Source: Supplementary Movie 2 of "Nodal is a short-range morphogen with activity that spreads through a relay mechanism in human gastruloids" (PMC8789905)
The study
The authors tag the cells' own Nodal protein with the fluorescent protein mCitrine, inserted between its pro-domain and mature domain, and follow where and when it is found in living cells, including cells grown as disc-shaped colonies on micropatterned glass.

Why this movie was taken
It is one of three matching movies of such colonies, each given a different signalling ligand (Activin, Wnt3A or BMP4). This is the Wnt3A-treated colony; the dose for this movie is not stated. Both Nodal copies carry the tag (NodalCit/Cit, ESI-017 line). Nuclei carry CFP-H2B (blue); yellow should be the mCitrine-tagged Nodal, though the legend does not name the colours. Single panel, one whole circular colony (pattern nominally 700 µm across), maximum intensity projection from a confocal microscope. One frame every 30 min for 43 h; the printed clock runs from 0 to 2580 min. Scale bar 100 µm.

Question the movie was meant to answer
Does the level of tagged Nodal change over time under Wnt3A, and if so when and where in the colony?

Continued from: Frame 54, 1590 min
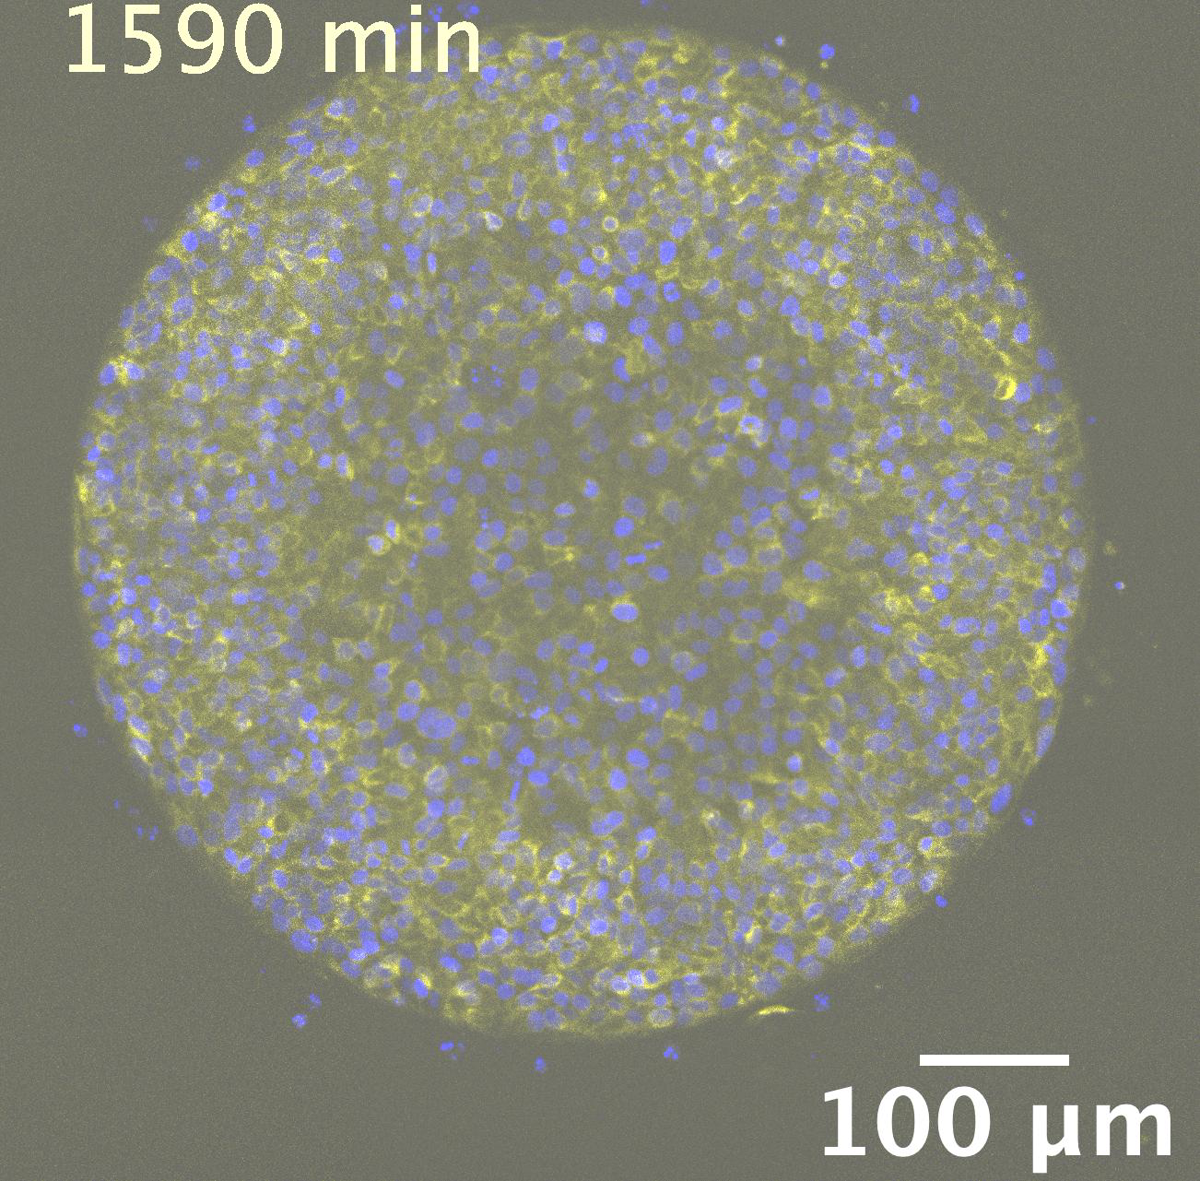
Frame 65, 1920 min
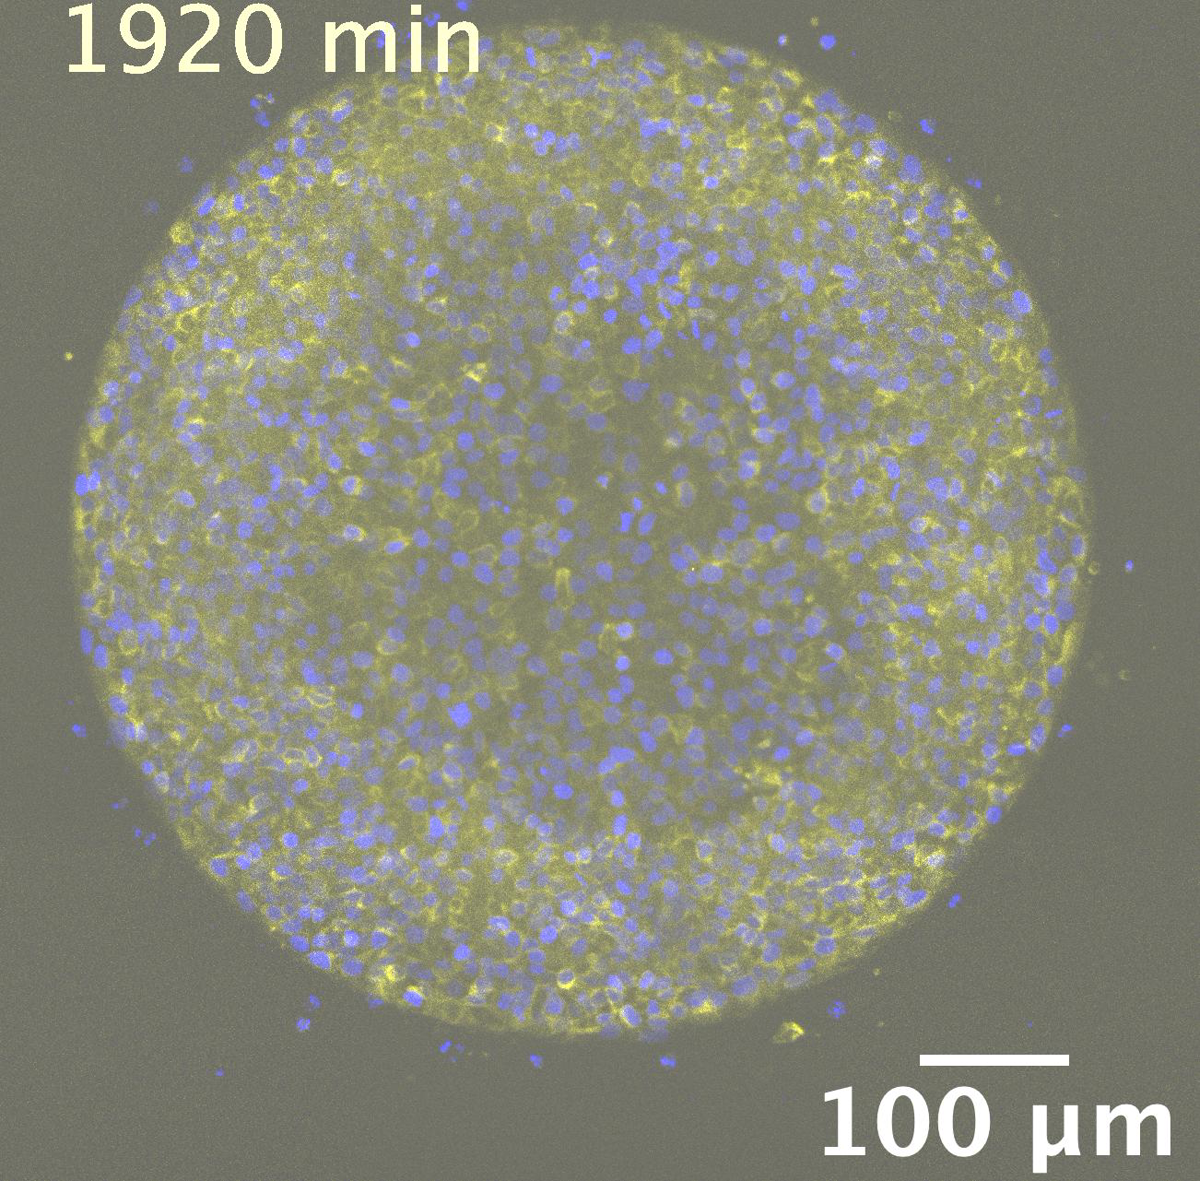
The colony's outer zone is still gaining Nodal, but more slowly and no longer through its strongest producers. Average mCitrine there rises by about 8% from 1590 to 1920 min, against about 18% over the interval before, and the gain lies in an increasingly even network between the rims. The brightest cells stop brightening and stand out less; one bright, rounded cell near the margin cannot be picked out by 1860 min. In those cells synthesis may now be balanced or slightly outpaced by secretion and turnover, perhaps with LEFTY damping the SMAD2/3 feedback, while Nodal builds up in or around their neighbours. Light scatter in a thickening layer could also soften the brightest rims.

Central cells still divide: a ring-shaped chromosome array, probably prometaphase, appears at the zone's inner border around 1800 min, and nuclei in the core become more crowded, especially in one cluster off centre. Average Nodal in the core does not rise with that crowding, and its strong rims become fewer. This weakens cell density as the sole cause of the radial contrast and supports a real difference in Nodal accumulation. The border remains ragged, with no inward advance.

The edge also sheds Nodal-containing material: a crescent of mCitrine with no bright nucleus, detached just outside the margin by 1590 min, gathers into a compact body by about 1830 min, probably a dying cell or cell fragment.

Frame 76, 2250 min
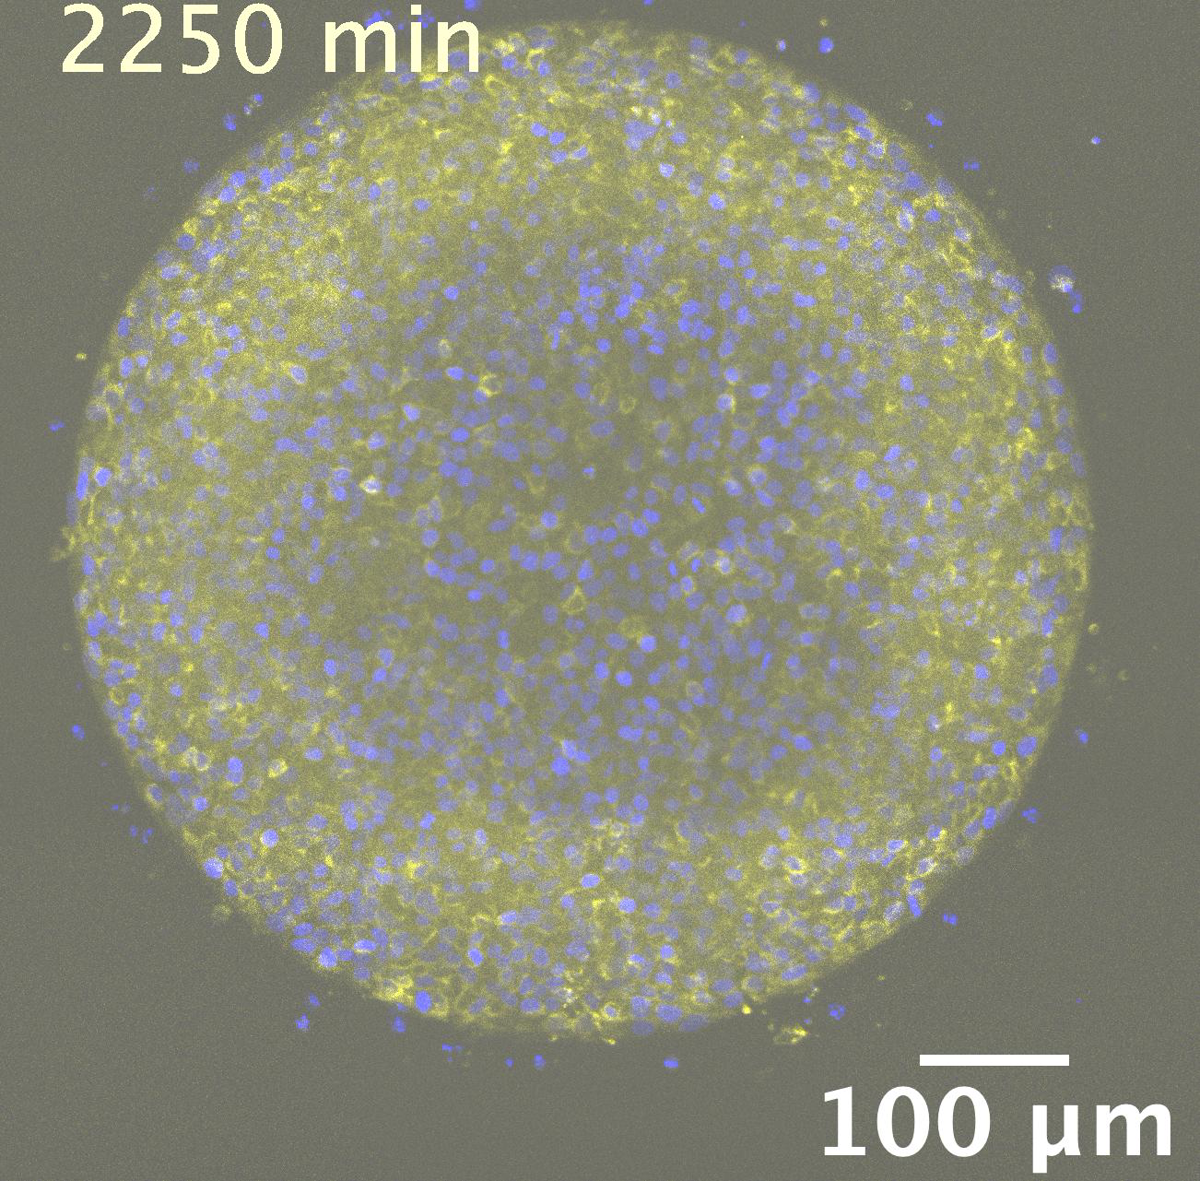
The colony is sharpening its Nodal pattern from both sides. Cells in the outer zone accumulate Nodal faster again: average mCitrine there climbs by about 16% from 1920 to 2250 min, twice the gain of the previous interval and mostly as diffuse signal between the rims, while the core average stays nearly level. Over the same hours the transition between zone and core loses its strong producers: mCitrine rims that many cells had at 1920 min thin out, covering less than half their former area, although diffuse signal there rises slightly. The border keeps its place and has not moved inward.

Falling Nodal transcription in these inner cells, perhaps under DKK1 or LEFTY, would fit as stored protein is secreted and degraded. Cells moving outward or changing depth could also contribute, since individual rims are hard to follow in this crowded layer. The diffuse gain outside could be more producing cells, Nodal released and held around cells, or taller and stacked cells. Peripheral nuclei look paler and more veiled, so a thickening layer may account for part of it.

Turnover at the edge continues: a second mCitrine-positive body, with bright compact H2B, appears just outside another part of the margin by 2040 min and looks clumped later, probably a shed, dying cell.

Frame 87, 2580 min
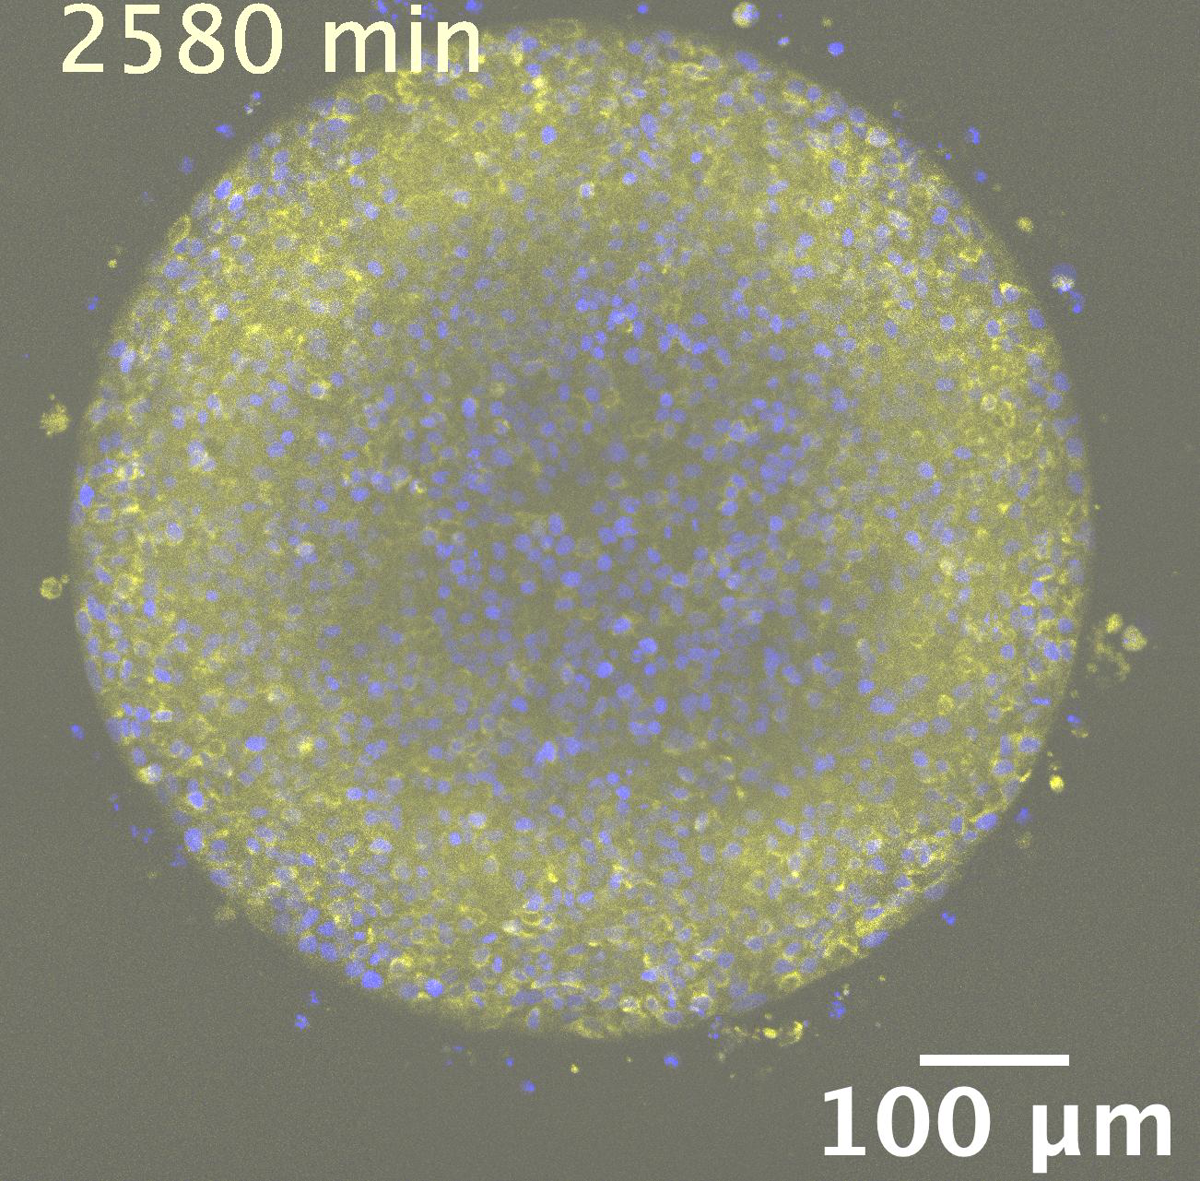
The colony ends with its Nodal pattern still strengthening slightly: average mCitrine in the outer zone gains about another 8% after 2250 min, while the core dips by about 6% and loses most of its remaining strong producers. Several central cells with clear rims at 2250 min are faint or can no longer be picked out by 2580 min, continuing the earlier inner-border loss. Core nuclei stay well defined as the rims fade, so blurring by a thickening layer is a poor explanation there. Reduced transcription followed by secretion and turnover would fit, although cells changing depth could contribute. The ragged border still has not advanced inward.

Cell loss at the margin becomes more obvious. mCitrine-positive bodies collect just outside it in several places from about 2310 min, some rounded and others clumped, probably extruded, dying cells. Their signal may be partly autofluorescence.

Over 43 h, then, Nodal rose from scattered cells to a colony-wide response; the core then levelled off while a broad outer zone kept accumulating. That fits regional control of production and retention better than a travelling front of Nodal protein. In other work on Wnt-treated colonies, the Wnt response itself moves inward from the edge with a wave of epithelial-mesenchymal transition [PMC6814242]; no matching inward movement of tagged Nodal is visible here. This colony alone cannot show how much is due to Wnt3A, and a thicker periphery may exaggerate the contrast.

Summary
Each cell in this colony can make and sense Nodal. In other work, Wnt acting through β-catenin raises NODAL transcription, SMAD2/3 feedback amplifies it, and LEFTY and DKK1 restrain the response. At 0 min the cells held little detectable mCitrine-Nodal. Faint patches appeared from about 200 min in scattered cells, with no edge ring, and by 660 min many cells across the disc carried perinuclear signal, probably Nodal in the secretory pathway. Accumulation was colony-wide by 930 min and favoured a broad outer zone by 1260 min. The core average then stayed nearly level while the outer zone kept gaining to the end, slowest around 1590–1920 min and mostly as diffuse signal between its strong producers. Cells in the core and transition gradually lost their rims, leaving an evenly dim core by 2580 min. Meanwhile cells divided and filled the gaps, a margin that withdrew mainly at 330–420 min was closed by about 1140 min, and cell debris collected outside the edge. Feedback and inhibitors could explain the pattern, but the movie measures only Nodal.

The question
Yes: tagged Nodal changes, rising within hours in scattered cells and later concentrating in an uneven outer zone, roughly 135 µm wide, around a dim core. The frames at 0, 660 and 1260 min show the rise and emerging bias; 1920 and 2580 min show the sharpened contrast without inward advance. The ratio of the peak of the zone to the core grows from about 1.4 at 1080 min to 2.4 by 2520 min, mainly because the outer zone rises. The sister colonies help: under BMP4, tagged Nodal stays about ten times lower at 1260 min and appears later as a ring, so culture time and crowding alone do not give this early rise. Under Activin it rises about as early and also ends as a bright outer ring, narrower and level after about 1920 min, so neither the early rise nor the outer bias is peculiar to Wnt3A. The movie answers when and where clearly in outline, but only partly in amount. Thickening can inflate projected peripheral signal, scatter can hide cells, and assigning this channel to mCitrine is an inference. There is no untreated colony, equal display settings across the three movies are assumed from their matching background, and one colony per ligand cannot show reproducibility.

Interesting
First, early producers are scattered, including well inside the disc, before any radial bias. Cells may differ in Wnt responsiveness or starting state. I am confident of the scatter, not its cause. Tracking cells with β-catenin and NODAL transcription reporters, beside untreated colonies, would test this.

Second, strong rims become rarer in the core from about 1600 min, and in the transition most clearly after 1920 min, although cells there become more crowded and the outer zone keeps gaining. This could mean NODAL shut-off, faster secretion, or cells moving. I am fairly confident of the loss in the core, where nuclei stay clear; in the transition, depth and scatter could contribute. Tracking cells in three dimensions, imaging NODAL transcripts, and removing LEFTY or DKK1 would separate these.

Third, the retracted margin refills by about 1140 min and joins the Nodal-rich zone. The Activin colony retracts at several margins in the same hours and also refills, so retraction is probably not a specific Wnt3A effect. Edge position may set Nodal competence, or producers may simply have moved in. The refilling is clear; its meaning is uncertain. Cutting a margin by laser and tracking the refilling cells would distinguish induction from migration.

